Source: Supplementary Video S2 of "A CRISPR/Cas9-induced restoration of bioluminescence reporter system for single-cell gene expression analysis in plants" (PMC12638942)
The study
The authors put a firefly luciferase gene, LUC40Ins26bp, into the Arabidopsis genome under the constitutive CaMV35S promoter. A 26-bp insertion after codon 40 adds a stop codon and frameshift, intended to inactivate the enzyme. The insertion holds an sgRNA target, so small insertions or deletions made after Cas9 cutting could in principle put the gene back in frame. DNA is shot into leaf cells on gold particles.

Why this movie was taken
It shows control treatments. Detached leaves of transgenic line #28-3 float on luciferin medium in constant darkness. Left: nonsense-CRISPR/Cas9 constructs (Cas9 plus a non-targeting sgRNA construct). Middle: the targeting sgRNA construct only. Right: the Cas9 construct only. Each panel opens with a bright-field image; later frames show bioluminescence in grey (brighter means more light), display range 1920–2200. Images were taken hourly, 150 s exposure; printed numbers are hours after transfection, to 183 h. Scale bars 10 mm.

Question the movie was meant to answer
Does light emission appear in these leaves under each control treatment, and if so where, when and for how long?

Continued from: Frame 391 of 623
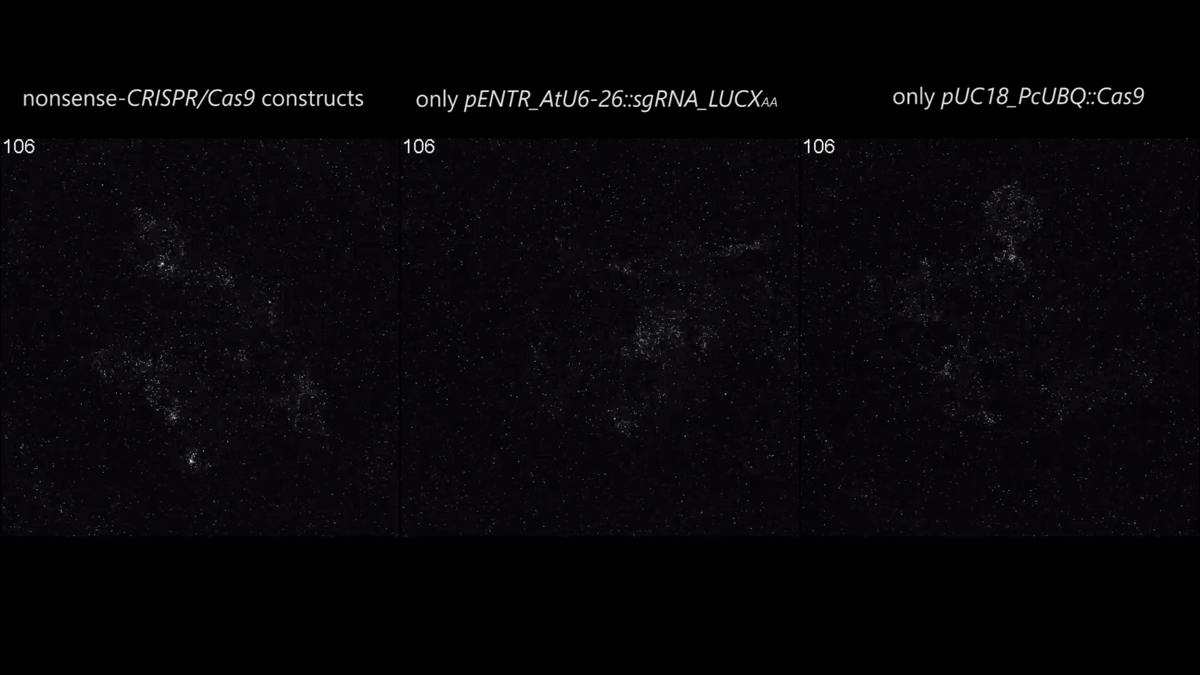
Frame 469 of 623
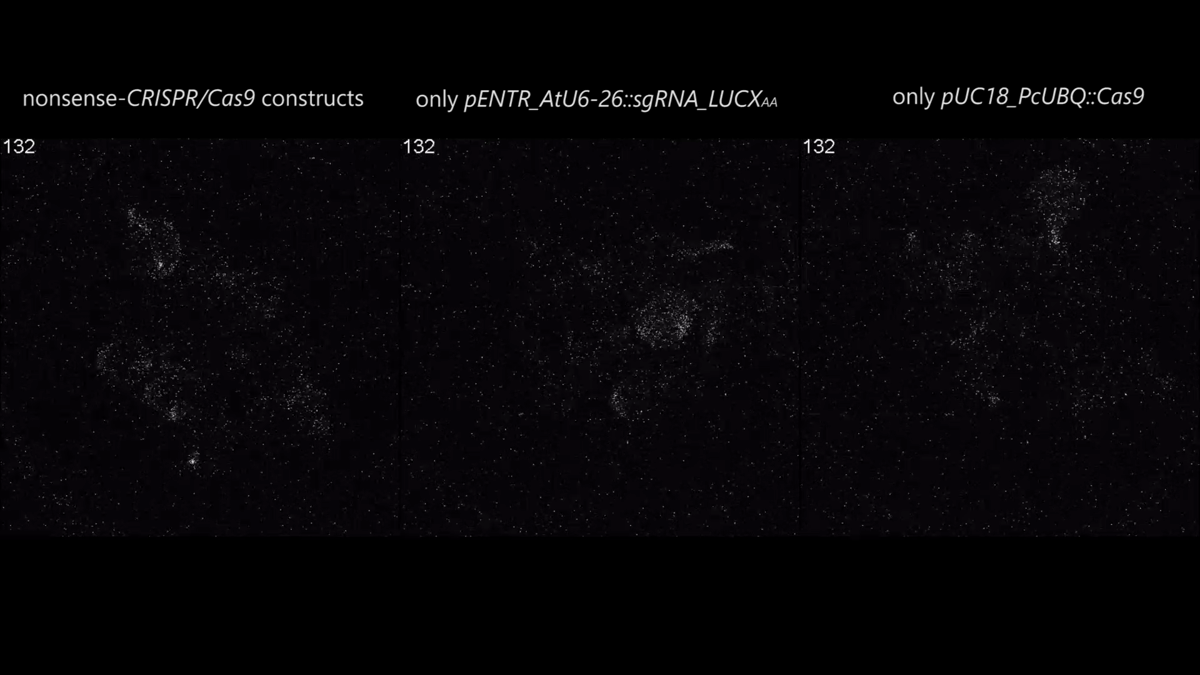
In the Cas9-only dish, the light comes from leaf tissue itself: the brightest blade and its stronger petiole junction travel together around the dish, away by 118 h, at another side by 128 h and near the start at 132 h. The petiole keeps pointing inward, so the floating group was probably turned passively rather than one leaf fading as another lit up. This glow remains diffuse, which fits leaky luciferase or uneven luciferin uptake better than a repaired cell.

With the nonsense guide, the set-apart leaf's petiole-base point dims through about 114–121 h, less deeply than before, then recovers from 122 h. This trough follows the last by only about 18 h, compared with 30 h before, so the light fluctuates irregularly, probably with local synthesis or ATP supply, instead of keeping a daily rhythm. The far leaf's blade point stays bright throughout, while that leaf's petiole also becomes more luminous.

Under guide alone, the central blade brightens by about half again by 132 h, without a lasting point. After five dark days, senescing tissue may be losing chlorophyll that absorbed its own light, or oxidising more.

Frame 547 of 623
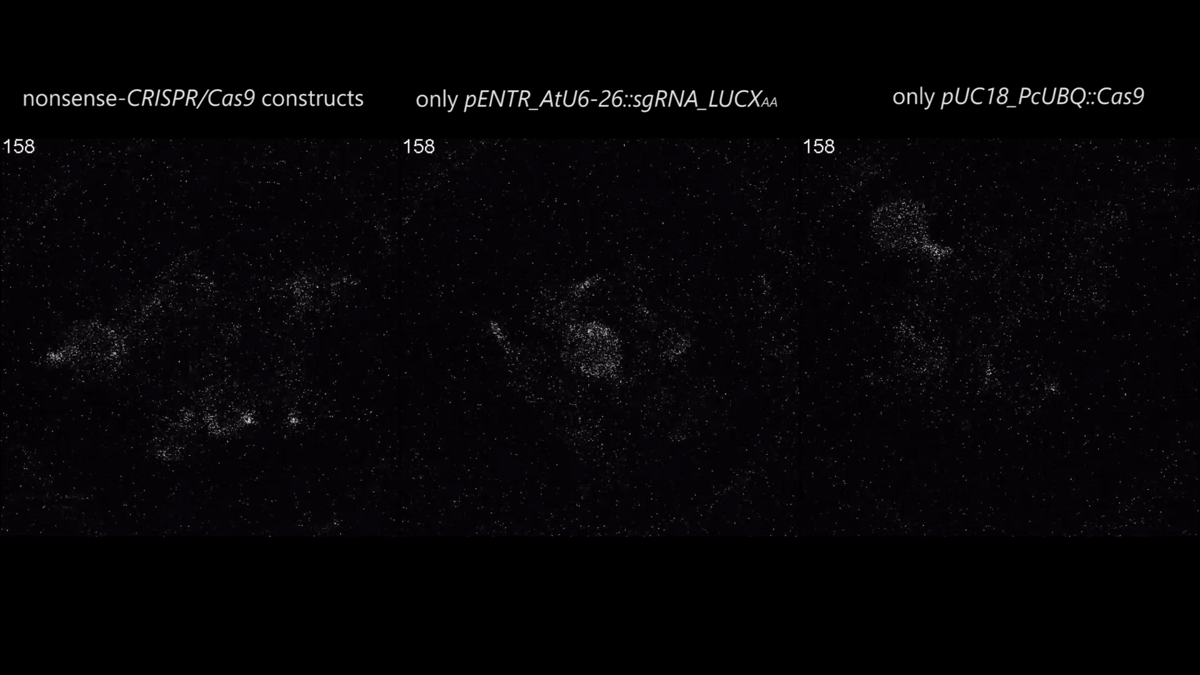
Whole blades are giving off more light late in the dark period, and this probably reflects a change in the leaf tissue, not gene repair. The central guide-only leaf keeps brightening from 132 to 158 h, and the leading Cas9-only leaf is also clearer, although each dish lacks half of the editing pair. Ageing leaves losing chlorophyll would let more leaky luciferase light escape; rising lipid oxidation is an alternative. Both leaves keep their glow as they drift, so the source lies within their tissue.

With the nonsense guide, the set-apart leaf's petiole-base point stays lit from 133 to 146 h. It and the other sites blur at 147–150 h, when the whole floating group swings round, then are compact again from 151 h, so this is movement and not a loss of enzyme activity. The points move with their leaves, which ties them to tissue.

The neighbouring leaf's petiole-base site strengthens to nearly match it by 158 h. The far leaf's blade point remains lit beside a brightening petiole end. Light at petiole bases that grows for days could come from local wounding, senescence or luciferin entry as well as active luciferase.

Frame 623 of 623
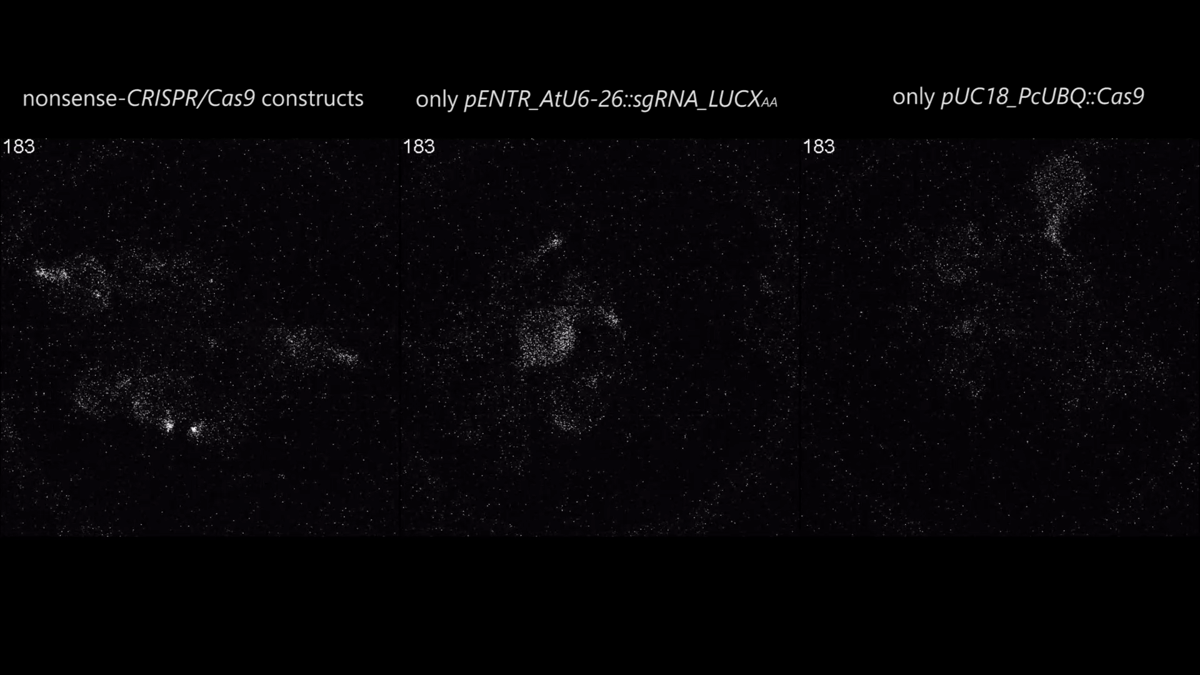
More than a week after bombardment, a few nonsense-guide sites still emit strongly, so their cells are probably alive and still making luciferase. The petiole-base sites of two neighbouring leaves become about equally bright and are the strongest light in the dish by 177–183 h. The set-apart leaf's site halves for one hour at 170 h and then recovers, while its neighbour's holds steady. The leaves drift closer together, but the two sites stay separate. The far leaf's blade point also remains lit to the end, beside a bright petiole, after about a week of nearly continuous emission.

The other controls end without a lasting point. The guide-only central blade keeps brightening, to several times its light on the third day, and the leading Cas9-only leaf and its brighter petiole keep theirs after swinging around the dish between 174 and 178 h. Petioles glow under all three controls, which fits luciferin entering cut ends, less chlorophyll or wound oxidation. Because the two brightest nonsense-guide sites lie at petiole bases, local tissue emission could contribute there; the compact point inside a blade is harder to explain that way. Light alone cannot prove gene repair.

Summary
These leaf cells carry a luciferase gene that should yield only an inactive fragment. Restoring it by design needs Cas9 and a matching guide to cut the insertion, followed by a frame-restoring repair; each control lacks part of that pair. Cells with active enzyme would oxidise luciferin using ATP and oxygen.

All three groups nevertheless glowed weakly from 1 h. Blade glow faded over the first hours, reached a minimum near 40–55 h and then rose again to 183 h, most in one central guide-only blade. From the first day the light also outlined petioles in every dish. Leaky luciferase is a likely source: in the companion movie, Col-0 leaves without the broken gene showed almost no such late glow, although exposures were shorter.

Compact points were few. With nonsense constructs, sites lit from 5, 8, 12 and 36 h; the first two faded, while a blade point and a petiole-base point lasted to 183 h. A second petiole-base site grew slowly. The guide-only dish had one weak point at about 8–18 h. Continued luciferase synthesis in living cells is likely at the lasting points but unproven.

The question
The movie answers partly. Light appears under every control. With nonsense constructs, discrete points appear from 5 h (frame 95), three by 15 h (frame 119) and another by 36 h (frame 235), with a blade point and two petiole-base sites bright to 183 h (frame 623). Guide-only leaves show diffuse glow from 1 h to the end, strongest late in the central blade, and one weak point from about 8 to 18 h. Cas9-only leaves show diffuse glow throughout, strongest in one blade and its petiole, and no confirmed lasting point. Against about 30 points in matched-guide leaves in the companion movie, these are rare. Where and when are fairly clear, but the source is not: signal is near noise, and no untransfected leaves are shown.

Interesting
1. A few points shine without matched editing, including one without Cas9. The site that rose at 5 h and faded over a day resembles the transient light of intact luciferase DNA in the companion movie, whereas the blade point lit from 12 to 183 h resembles edited cells there. Stray DNA and rare frame restoration may both occur. I am confident of the points, unsure of the cause, with one dish each. Repeat with more dishes and sequence the target from excised spots.

2. One petiole-base point dipped at about 66–71, 94–101 and 114–121 h while the blade point stayed bright. This is too uneven for a daily rhythm and suggests changing synthesis or ATP supply in living cells; a later loss at 147–150 h was only leaf movement. Confidence is fairly high for the dips, low for the cause. Co-deliver a second luciferase with a separate substrate.

3. Blade and petiole glow rises after two to three days in all three dishes. Chlorophyll loss could unmask leaky luciferase, or lipid oxidation could rise. The change is clear, its cause uncertain. Compare wild-type and transgenic leaves with and without luciferin at equal exposure while measuring chlorophyll and emission spectra.

